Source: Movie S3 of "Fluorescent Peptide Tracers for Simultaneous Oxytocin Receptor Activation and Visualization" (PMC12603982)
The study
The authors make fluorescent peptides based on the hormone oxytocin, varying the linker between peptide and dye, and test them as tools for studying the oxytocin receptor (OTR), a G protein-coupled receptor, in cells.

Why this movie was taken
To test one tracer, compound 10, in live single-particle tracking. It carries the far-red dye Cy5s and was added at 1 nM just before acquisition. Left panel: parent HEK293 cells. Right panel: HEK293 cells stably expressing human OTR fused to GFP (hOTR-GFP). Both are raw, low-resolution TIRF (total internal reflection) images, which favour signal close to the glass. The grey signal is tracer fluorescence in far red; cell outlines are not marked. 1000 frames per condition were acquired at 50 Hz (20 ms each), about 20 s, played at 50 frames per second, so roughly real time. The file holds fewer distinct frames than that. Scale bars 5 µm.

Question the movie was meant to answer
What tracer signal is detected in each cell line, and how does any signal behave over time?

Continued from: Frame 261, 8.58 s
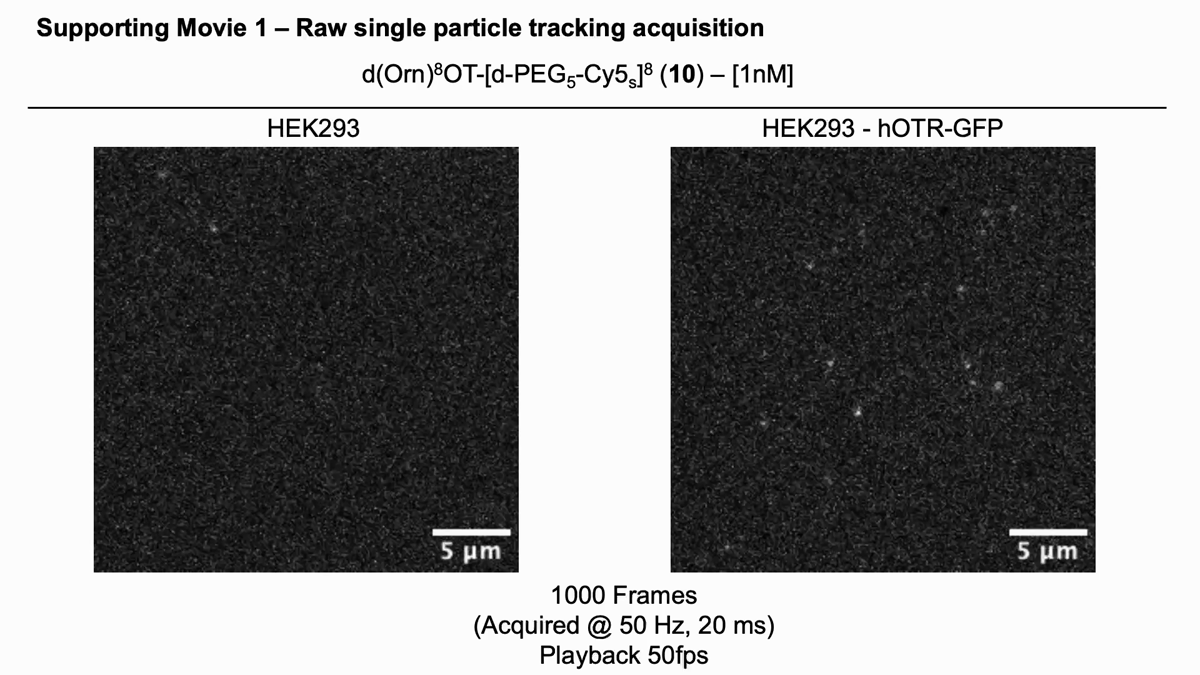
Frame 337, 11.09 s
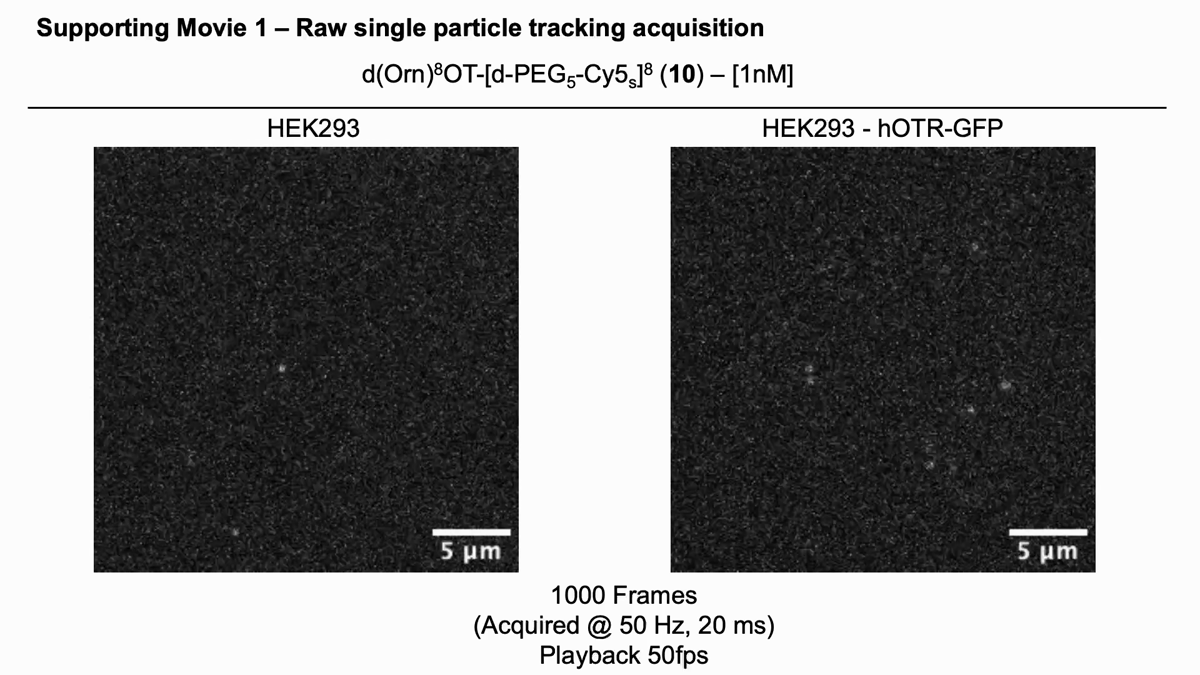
The receptor-expressing cells keep exchanging visible tracer at random, while the parent cells again hold only a few spots, all seemingly fixed. Puncta on the hOTR-GFP cells fall from about a dozen at 8.58 s to about three at 9.24 s, then number about six to ten through 11.09 s. Binding or dye recovery still offsets losses, though the exchange between the two is unresolved.

Two complexes each wander by no more than about 0.6 µm between 9.4 and 9.83 s, fitting slow receptor diffusion. A side punctum moves about 1 µm between 10.69 and 11.09 s, so freer movement continues. An upper punctum disappears for about 0.2 s after 10.36 s and one is then seen about 1 µm away, which could be the same receptor or a neighbour. The upper punctum fixed since 7.72 s is gone after 8.91 s. Close doublets at 10.66 and 11.09 s sit at different places, so no lasting cluster or internalisation site is evident.

In the parent cells, one spot holds its place until 9.77 s; none is clear at 9.83 or 10.26 s, then another stays fixed from about 10.4 to 11.09 s, again favouring stuck tracer.

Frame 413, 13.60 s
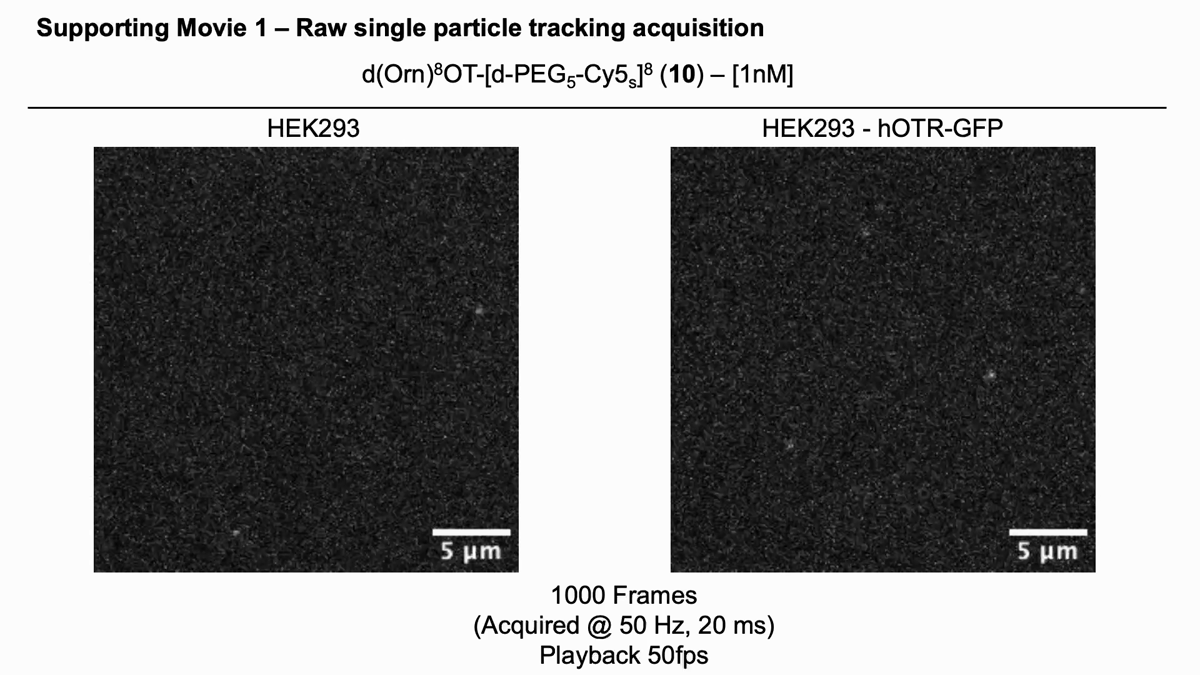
The tracer-bound receptors keep turning over, while tracer on the parent cells again behaves as if stuck. Puncta on the hOTR-GFP cells rise from about six to a dozen or more by 11.52–11.62 s, stay near eight to twelve through 13.17 s, then number three to five between about 13.5 and 13.60 s. A dip equally low occurred near 9.2 s and recovered, so this one need not mean cumulative bleaching.

Mobility still varies. A lower complex stays within about 0.1 µm from 11.16 to 11.91 s, while a side complex drifts about 0.6 µm between 12.94 and 13.60 s. Others near the upper side shift by 0.6–0.8 µm within about half a second, as receptors diffusing more freely should. One lowest punctum holds its site from 12.21 to 12.94 s at the border of the cell's outline, so it may be stuck to glass.

In the parent cells, one faint spot keeps its site throughout these 2.5 s. A second, from about 12.2 s, repeatedly goes dark and returns at the same place, and is bright at 13.60 s; this fits blinking of immobile tracer or rebinding there. If the first is a single dye, Cy5s can outlast many receptor-associated puncta; an aggregate could also last this long.

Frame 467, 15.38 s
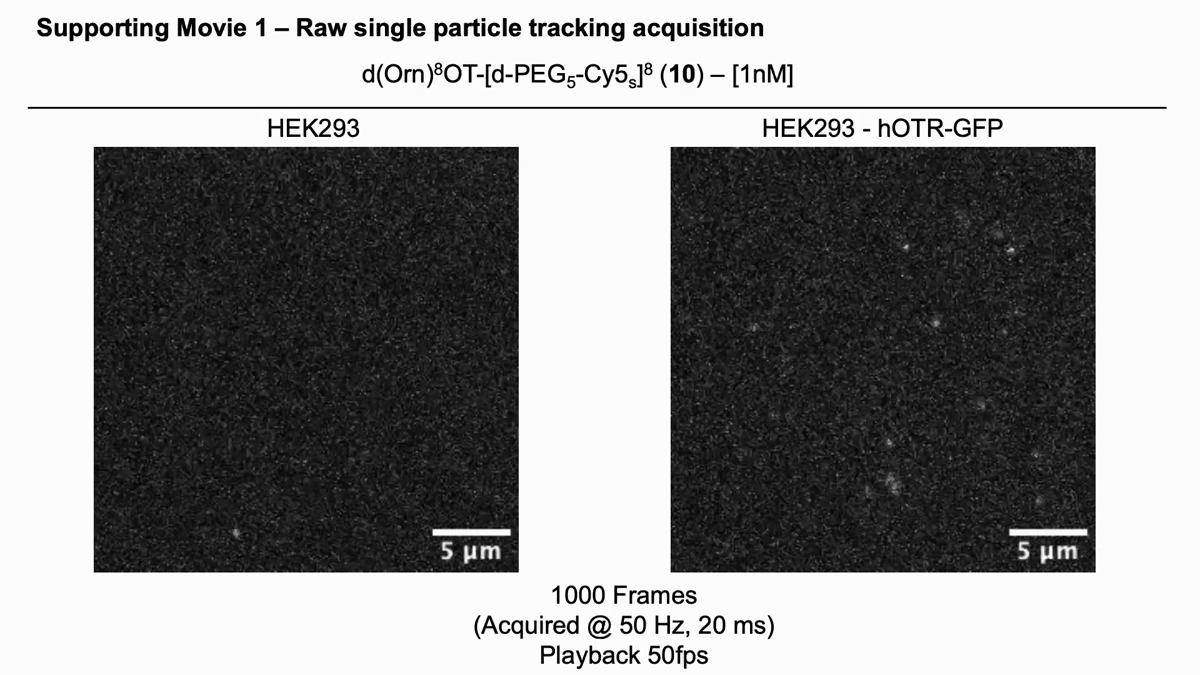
Tracer signal on the receptor-expressing cells recovers, so the low count at 13.60 s was another chance trough rather than the end point of cumulative bleaching. Puncta on the hOTR-GFP cells rise from three to five to about ten by 14.49 s, dip to about five at 15.08 s and reach ten or more by 15.38 s.

Three upper complexes each shift by no more than about 0.4 µm between 14.49 and 14.79 s, and none is evident there by 15.08 s. A lower central one stays within about 0.2 µm from 13.86 to 14.49 s. Both fit slow or confined receptors that then darken or escape. A lower side punctum stays fixed from 14.13 to 15.38 s, but it lies outside the outline traced by the mobile complexes, so it is most likely tracer stuck to bare glass. A blurred lower group at 15.38 s is new; overlap of complexes is as likely as clustering.

In the parent cells, one spot stays fixed throughout, again resembling stuck tracer. The second site seen before lights up again from 14.13 to 14.5 s, supporting blinking or rebinding at one spot. Others appear at different sites up to 15.08 s, each lasting half a second or less, consistent with brief nonspecific contacts.

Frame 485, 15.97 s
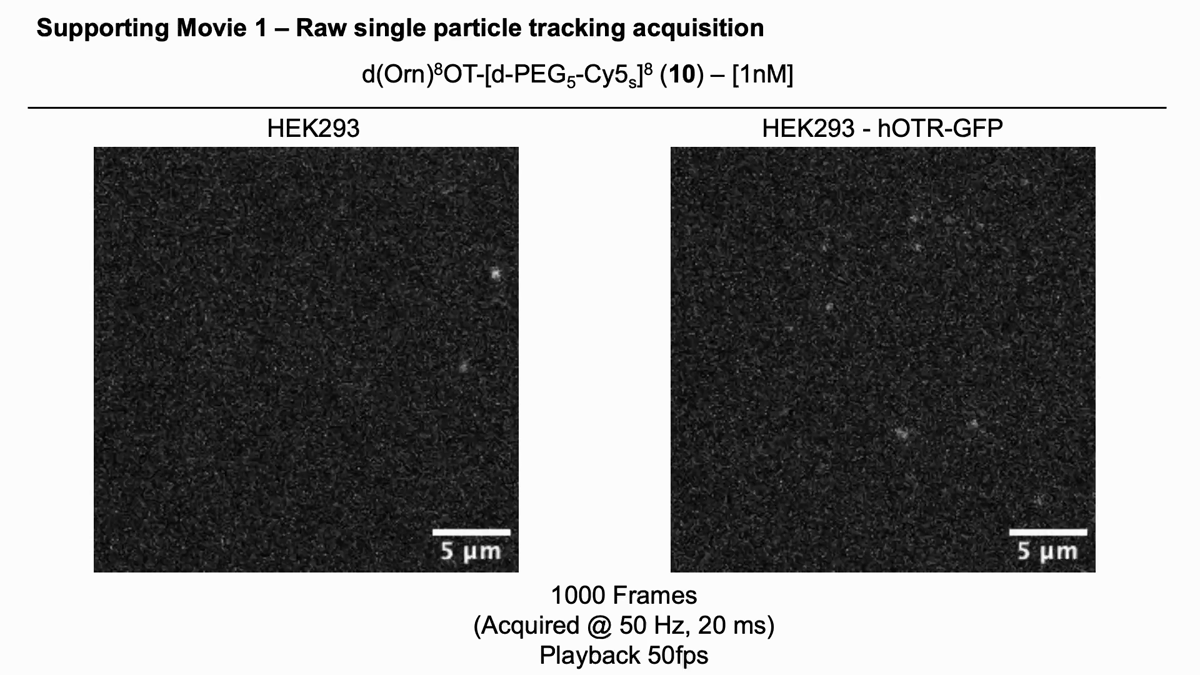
The receptor-expressing cells keep a modest, shifting set of tracer-bound complexes: puncta on the hOTR-GFP cells go from about ten to a dozen or more at 15.68 s, then to eight or more by 15.97 s. Two upper complexes each stay within roughly 0.5–0.8 µm from 15.68 s, while a third beside them is gone from its site by 15.97 s. One complex on the lower side, probably a single particle, drifts about 1 µm, as a mobile receptor should and stuck tracer should not.

The blurred lower group persists to 15.48 s but has dispersed by 15.58 s, favouring transient overlap over stable clustering. The lowest side punctum holds its old site, faint and fixed to within 0.1 µm. Since it lies outside the outline of the cell's mobile complexes, it is most likely tracer stuck to glass, and it gives a useful standard of immobility beside the drifting receptors.

The parent cells lose their long-lived spot after 15.38 s, having held it for about five seconds. Three spots appear there by 15.87 s and two remain unmoved at 15.97 s, again resembling adhesion, though 0.1 s is too short to exclude slow diffusion.

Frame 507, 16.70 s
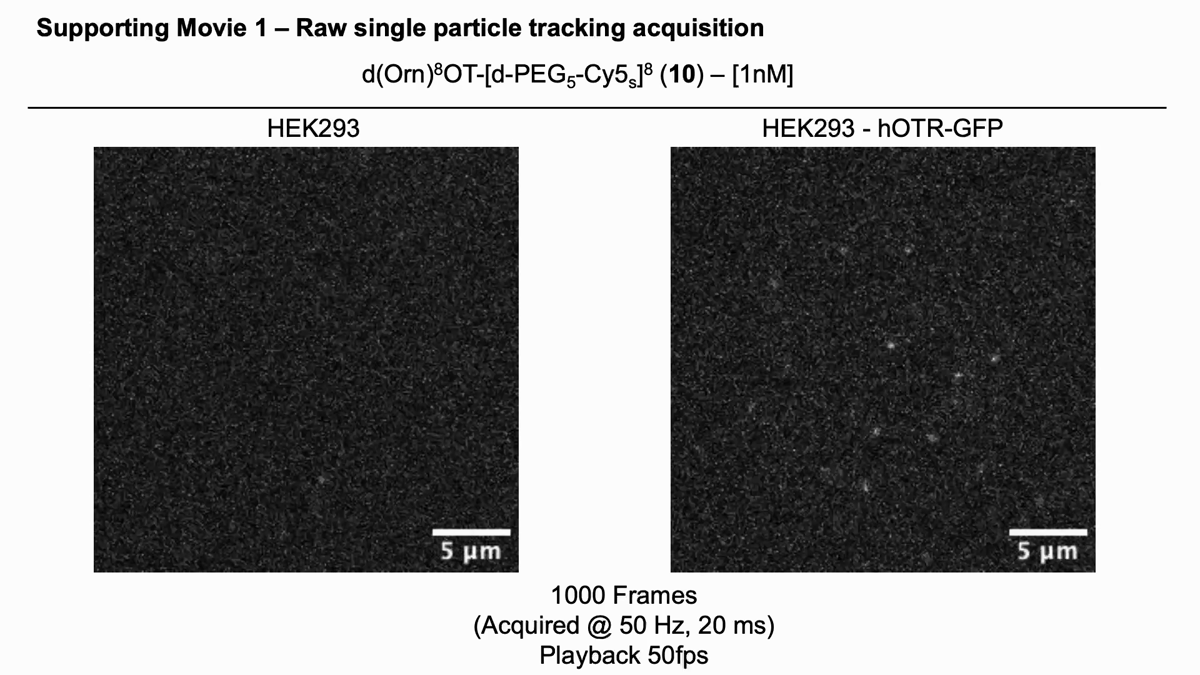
The receptor-expressing cells show another quick, chance-sized dip and recovery in visible tracer, from about ten puncta on the hOTR-GFP cells at 16.11 s to about five to seven at 16.20 s and back to ten or more by 16.70 s. Blinking, mobility and new binding remain unseparated.

Several complexes linger and wander slightly: one upper punctum stays within about 0.4 µm from 16.34 s, while one toward the side drifts about 0.8 µm. This again suggests slow to moderate receptor diffusion. The lower central signal resolves into two spots about 0.9 µm apart at 16.11 s, consistent with separate complexes, and both are gone by 16.20 s. The lowest side punctum stays fixed throughout, though faint; lying outside the cell's outline, it is still best read as tracer stuck to glass.

In the parent cells, both earlier spots are gone by 16.11 s, making them short contacts or bleached dyes. A new one keeps its site from 16.11 to 16.70 s, as stuck tracer should.

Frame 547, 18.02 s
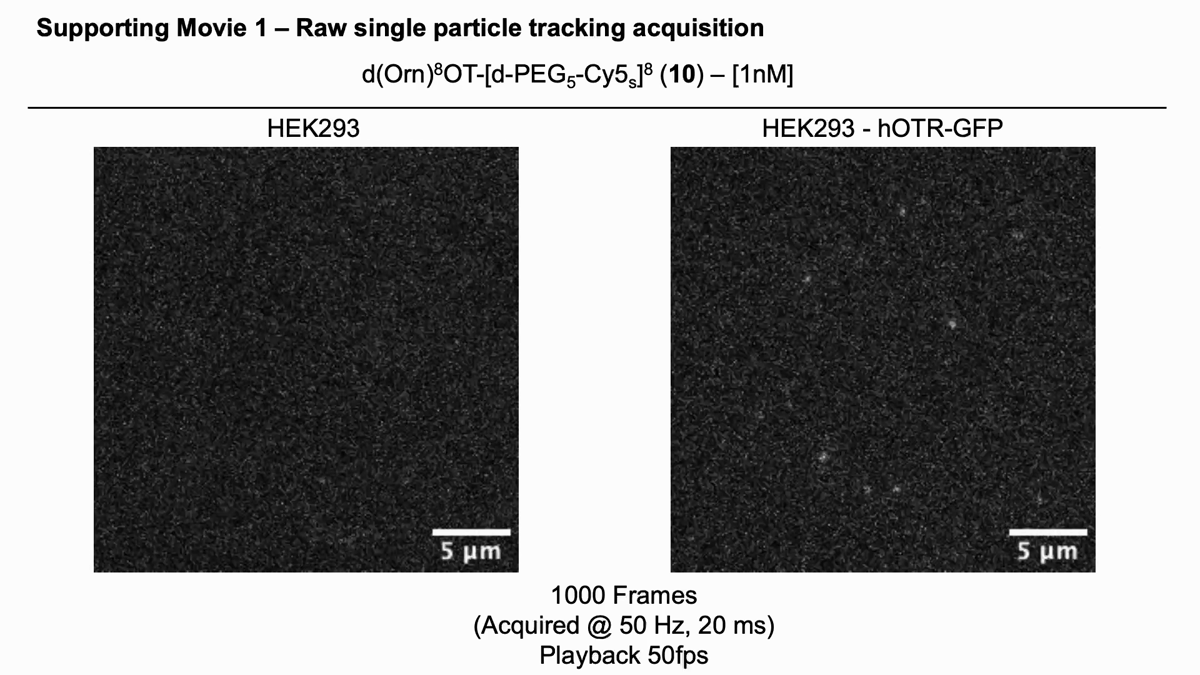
The receptor-expressing cells briefly gather several tracer-bound complexes in one lower membrane patch. One complex, probably the same particle from 16.96 s, moves around within about 1.4 µm there; two or three others lie beside it between about 17.3 and 17.76 s, one of them traceable for nearly half a second, and a single one remains by 17.8 s. The group spans roughly 1–1.5 µm, too wide for a single clathrin-coated pit and too resolved for one compact oligomer. The patch lies near the cell's border, where puncta are most frequent, so chance meeting of independently moving complexes is the simplest reading; a patch that slows receptors is possible, but the quick loss argues against stable clustering.

Visible puncta on the hOTR-GFP cells dip to about five to eight at 17.79 s, then number about eight to ten, so turnover continues. Upper and side complexes shift 0.5–0.7 µm over about 0.4 s, while the lowest side punctum, outside the cell's outline, stays fixed as stuck tracer would.

In the parent cells, the fixed spot brightens at 17.13 s and persists unmoved until about 18.0 s, almost two seconds in all, consistent with stuck tracer.

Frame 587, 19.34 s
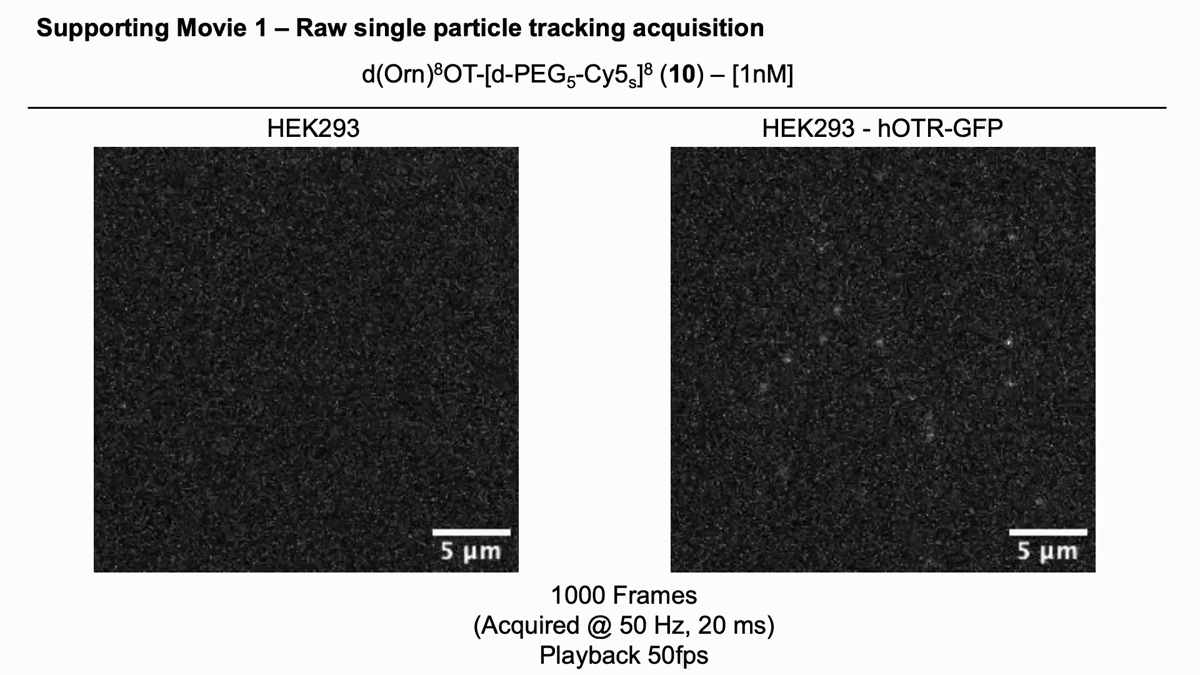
The tracer-bound receptors are still being renewed near the end of the recording: puncta on the hOTR-GFP cells number about five at 18.25–18.45 s, then ten or more by 18.91 s and again by 19.34 s. The average has not declined since the first second, so bleaching has not depleted the visible pool, though binding and dye recovery remain unseparated.

One lower complex, probably a single particle, creeps about 1.3 µm in small steps from 18.48 to 19.34 s, as a diffusing membrane receptor should and glass-stuck tracer should not. Two complexes about 2 µm apart differ: one holds within about 0.1 µm from 18.81 s, while the other drifts about 1.4 µm from 18.35 s. Such contrast within one small area points to local confinement or binding state rather than a whole slow patch. The lowest side punctum, beyond the cell's outline, remains fixed.

In the parent cells, a bright spot flashes at about 18.9 s only, consistent with brief nonspecific contact, and a very faint one flickers at a single site from about 18.2 s.

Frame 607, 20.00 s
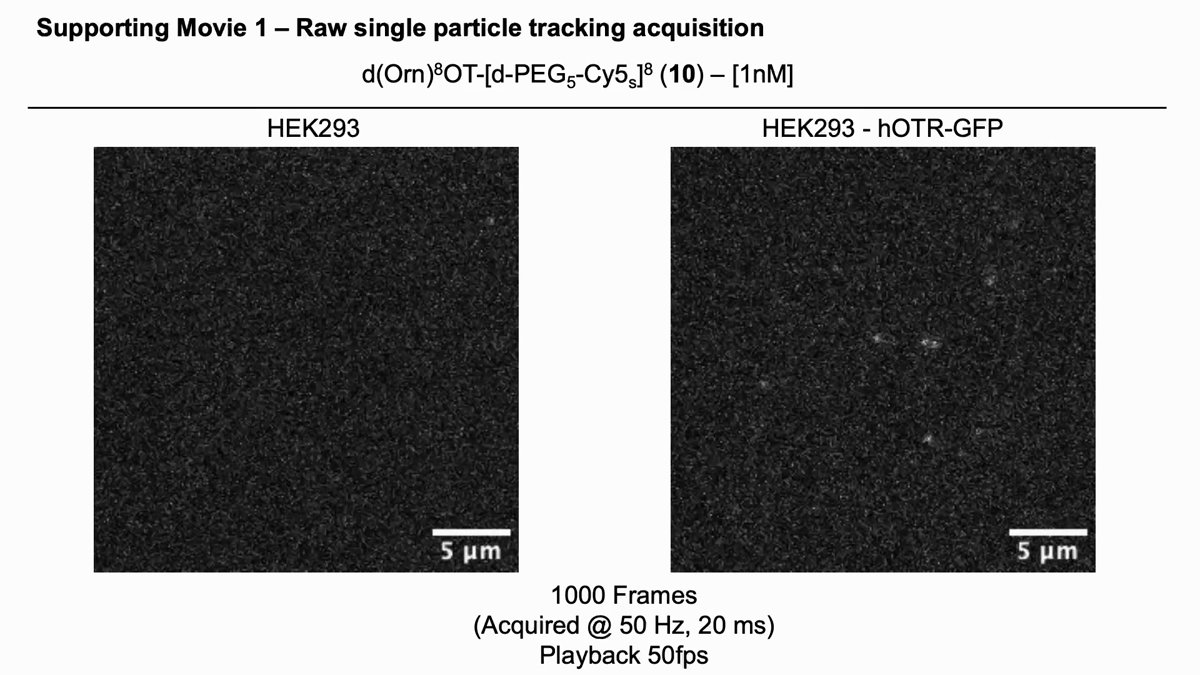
The receptor-expressing cells end the recording as they spent it, with single tracer-bound complexes lingering, moving and going dark: puncta on the hOTR-GFP cells fall from about eleven to five or six at 19.77 s, then return to seven or more by 20.00 s.

One central complex shifts less than about 0.6 µm from 19.57 s, then becomes a close pair about 0.6 µm apart at 19.90 s that persists to 20.00 s. A second receptor has probably arrived or become visible nearby; the gap is too wide for a dimer. An upper complex drifts about 1 µm by 19.67 s, while its neighbour barely moves until 19.67 s and is then gone. The lowest side punctum, fixed for more than five seconds outside the cell's outline, is not evident after 19.67 s; bleaching, blinking or detachment of glass-stuck tracer could explain this.

In the parent cells, the faint spot that flickered earlier keeps its site, probably stuck tracer. Overall, receptor expression adds more, and more mobile, bound tracer, and over 20 s those puncta map out one cell, densest toward its border and present on thin processes; the parent spots trace no such shape. Internalisation was not shown.

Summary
The oxytocin receptor sits in the plasma membrane and holds the peptide tracer there long enough for Cy5s to form a sharp spot; free tracer diffuses too fast. About 30 or more puncta are present on the hOTR-GFP cells at 0.00 s, against none persisting in the parent cells. They fall smoothly, with a time constant near 0.4 s, to a steady average of about nine that shows no decline through 20.00 s. Later dips and rises, between about three and seventeen, are no larger than chance gives when complexes appear and vanish independently. New binding, dye recovery and lateral arrival could all supply the replacements.

Over 20 s the puncta map one cell, roughly 18 by 21 µm, with thin processes. Average lateral diffusion is about 0.2 µm²/s: some complexes travel 1–1.5 µm within a second, while a minority stay within 0.1 µm. In the parent cells one or two spots are usual, from about 0.6 s; nearly all that can be followed stay within about 0.05 µm, some for seconds, resembling stuck tracer. No internalisation was shown; the companion movies follow it over minutes.

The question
The movie answers this largely. Receptor-expressing cells show more tracer at almost every moment (on average about nine puncta against one or two), and most of it moves as membrane receptors should, within a cell-shaped area. Individual puncta usually stay visible for a few tenths of a second. Parent cells show few, immobile, scattered spots, so some tracer is held without hOTR-GFP; one fixed spot at 14.13–19.67 s in the hOTR-GFP field lies outside the cell and behaves the same way. Counts come close at times, as at 7.06 s and near 13.5 s, so mobility as well as number identifies receptor binding. With one field per condition, no competitor and unmarked cell outlines, specificity is strongly suggested but not proven; blinking, bleaching and dissociation remain unseparated.

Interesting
1. The receptor-bound pool loses about two thirds of its visible puncta within 0.8 s, although tracer was just added. Prebound dyes probably bleach or enter dark states as illumination starts, leaving a population in which arrivals balance losses. The drop is clear, its cause uncertain. Varying laser power, and delaying illumination after tracer addition, would test this.

2. Mobility depends on place. Complexes within about 3.5 µm of the cell's border diffuse at roughly 0.24 µm²/s, those further in at about 0.10, and about a third of the inner ones against a tenth near the border barely move. Adhesion to the glass, actin or clathrin confinement, or arrestin engagement could slow the inner ones. I am fairly sure of the difference in this cell, unsure why. Tracking alongside clathrin, adhesion or arrestin markers, with an antagonist tracer, would help.

3. New puncta appear two to four times more often per area 1–3.5 µm inside the border than in the middle, although the first frames were about as dense in the middle. Tracer entering the cleft beneath the cell from its edge, or unbleached complexes diffusing in from the upper membrane, would both do this; my confidence is moderate. Repeating with intermittent illumination, and with the receptor GFP imaged alongside, would discriminate.

